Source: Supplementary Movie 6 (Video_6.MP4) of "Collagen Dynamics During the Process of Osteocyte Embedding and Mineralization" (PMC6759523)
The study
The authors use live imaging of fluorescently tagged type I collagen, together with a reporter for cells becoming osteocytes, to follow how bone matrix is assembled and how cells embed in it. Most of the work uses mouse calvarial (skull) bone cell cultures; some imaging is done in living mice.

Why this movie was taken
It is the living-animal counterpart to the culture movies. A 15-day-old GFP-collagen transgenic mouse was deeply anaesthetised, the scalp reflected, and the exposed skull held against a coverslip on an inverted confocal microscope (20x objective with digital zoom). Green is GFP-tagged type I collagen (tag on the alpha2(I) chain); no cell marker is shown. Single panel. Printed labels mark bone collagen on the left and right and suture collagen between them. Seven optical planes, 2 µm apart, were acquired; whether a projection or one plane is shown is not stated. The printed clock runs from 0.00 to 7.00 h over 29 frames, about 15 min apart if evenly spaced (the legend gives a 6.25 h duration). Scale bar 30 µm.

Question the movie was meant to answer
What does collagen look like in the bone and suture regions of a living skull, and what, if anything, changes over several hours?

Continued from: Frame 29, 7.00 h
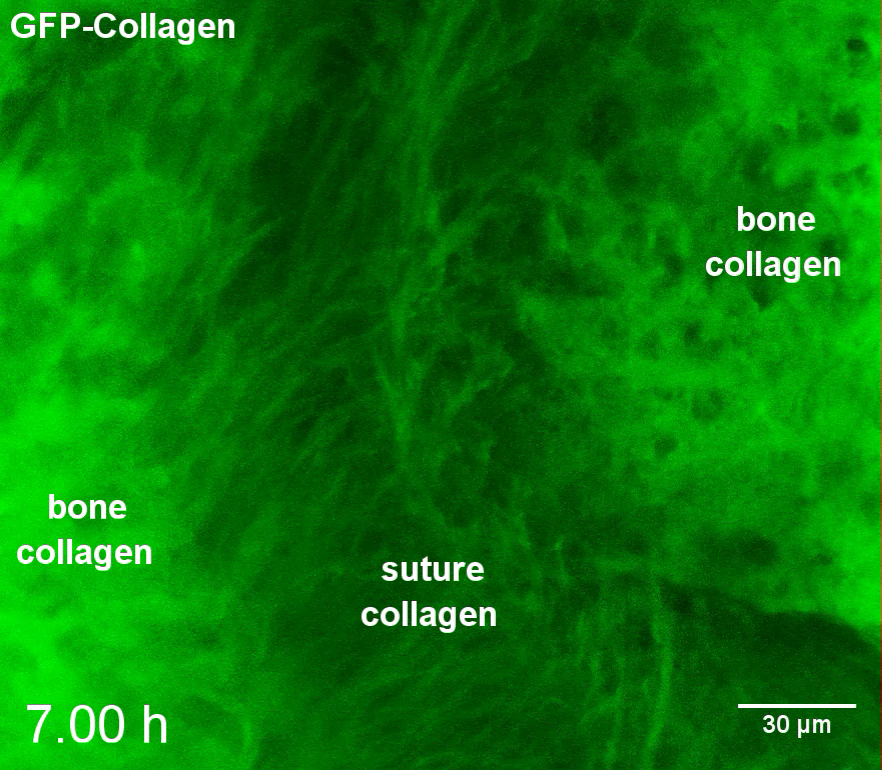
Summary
Two skull bones meet at a suture that joins them while still allowing growth. In such joints, osteoblasts deposit bone matrix at the bone edges, and fibroblasts and precursors maintain the tissue between. GFP-collagen here shows dense, feltlike bone matrix with lacuna-like cavities, and wavy, oblique suture bundles.

The right-hand bone moved as a stiff plate, by about 9–10 µm along the suture during the first hour. It paused, then reversed after about 1.75 h and by 4.00 h had returned to roughly its starting level. From about 2.5 h it also moved toward the opposite bone, fastest at 4–5 h (about 10 µm) and nearly stopping by 7.00 h. The opposite bone came about 5 µm to meet it after 1.25 h, so bone landmarks on the two sides ended roughly 24 µm closer. Suture bundles moved by graded amounts between them. Deposition cannot bring buried cavities together, so this is movement of plates, not growth. Abrupt changes in cavities and margins (0.75–1.25 h, 4.00 h) probably reflect changing depth. Matrix organisation persisted, without convincing assembly or resorption.

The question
The movie answers the question partly. It clearly shows what the collagen looks like: dense, cavity-bearing bone beside a suture of separate wavy bundles, best seen at 1.00 and 2.25 h and still recognisable at 7.00 h. What changes is the plates' relative position and the sampled depth: 0.00 against 1.00 h shows the first shift, 2.25 h the reversal, 4.00 against 5.00 h the closing, and 5.00 against 7.00 h the slowing.

The authors' legend attributes the relative motion to contraction of suture collagen. Approach from both sides is compatible with that, but the reversal along the suture and the abrupt start and stop also fit passive flexing of the mounted skull; the movie reports no force. It also does not establish whether collagen is remodelled. Motion of many micrometres would hide slow deposition or small cell-driven fibre movements, and without a cell marker, embedding cannot be followed. The absence of visible remodelling does not show that the matrix is inactive.

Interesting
1. The bones approached each other from both sides, with suture collagen displaced by graded amounts between them and some bundles turning more parallel to the joint from 4 h. The suture was compressed, either by its own contraction or by outside load. Confidence is high for the approach, moderate for the fibre turning, low for the cause. Repeat volumetric imaging with a rigidly fixed skull, with and without a contractility inhibitor, using mineral labels to track each bone.

2. Steep strands below the right-hand bone's lower edge persisted to 7.00 h and moved only about 3 µm while the bone just above travelled about 10 µm (4–5 h). They may form a separate suture layer and not anchoring fibres. Confidence is moderate. Trace them through full-depth stacks with second-harmonic imaging.

3. Late in the movie, a ringed cavity with a grainy interior lies among pits 1–2 µm wide. It could be a collagen-producing cell becoming embedded, with canaliculi around it. Confidence is low. Combine GFP-collagen with an osteocyte reporter, membrane label and mineral dye, correcting for drift.

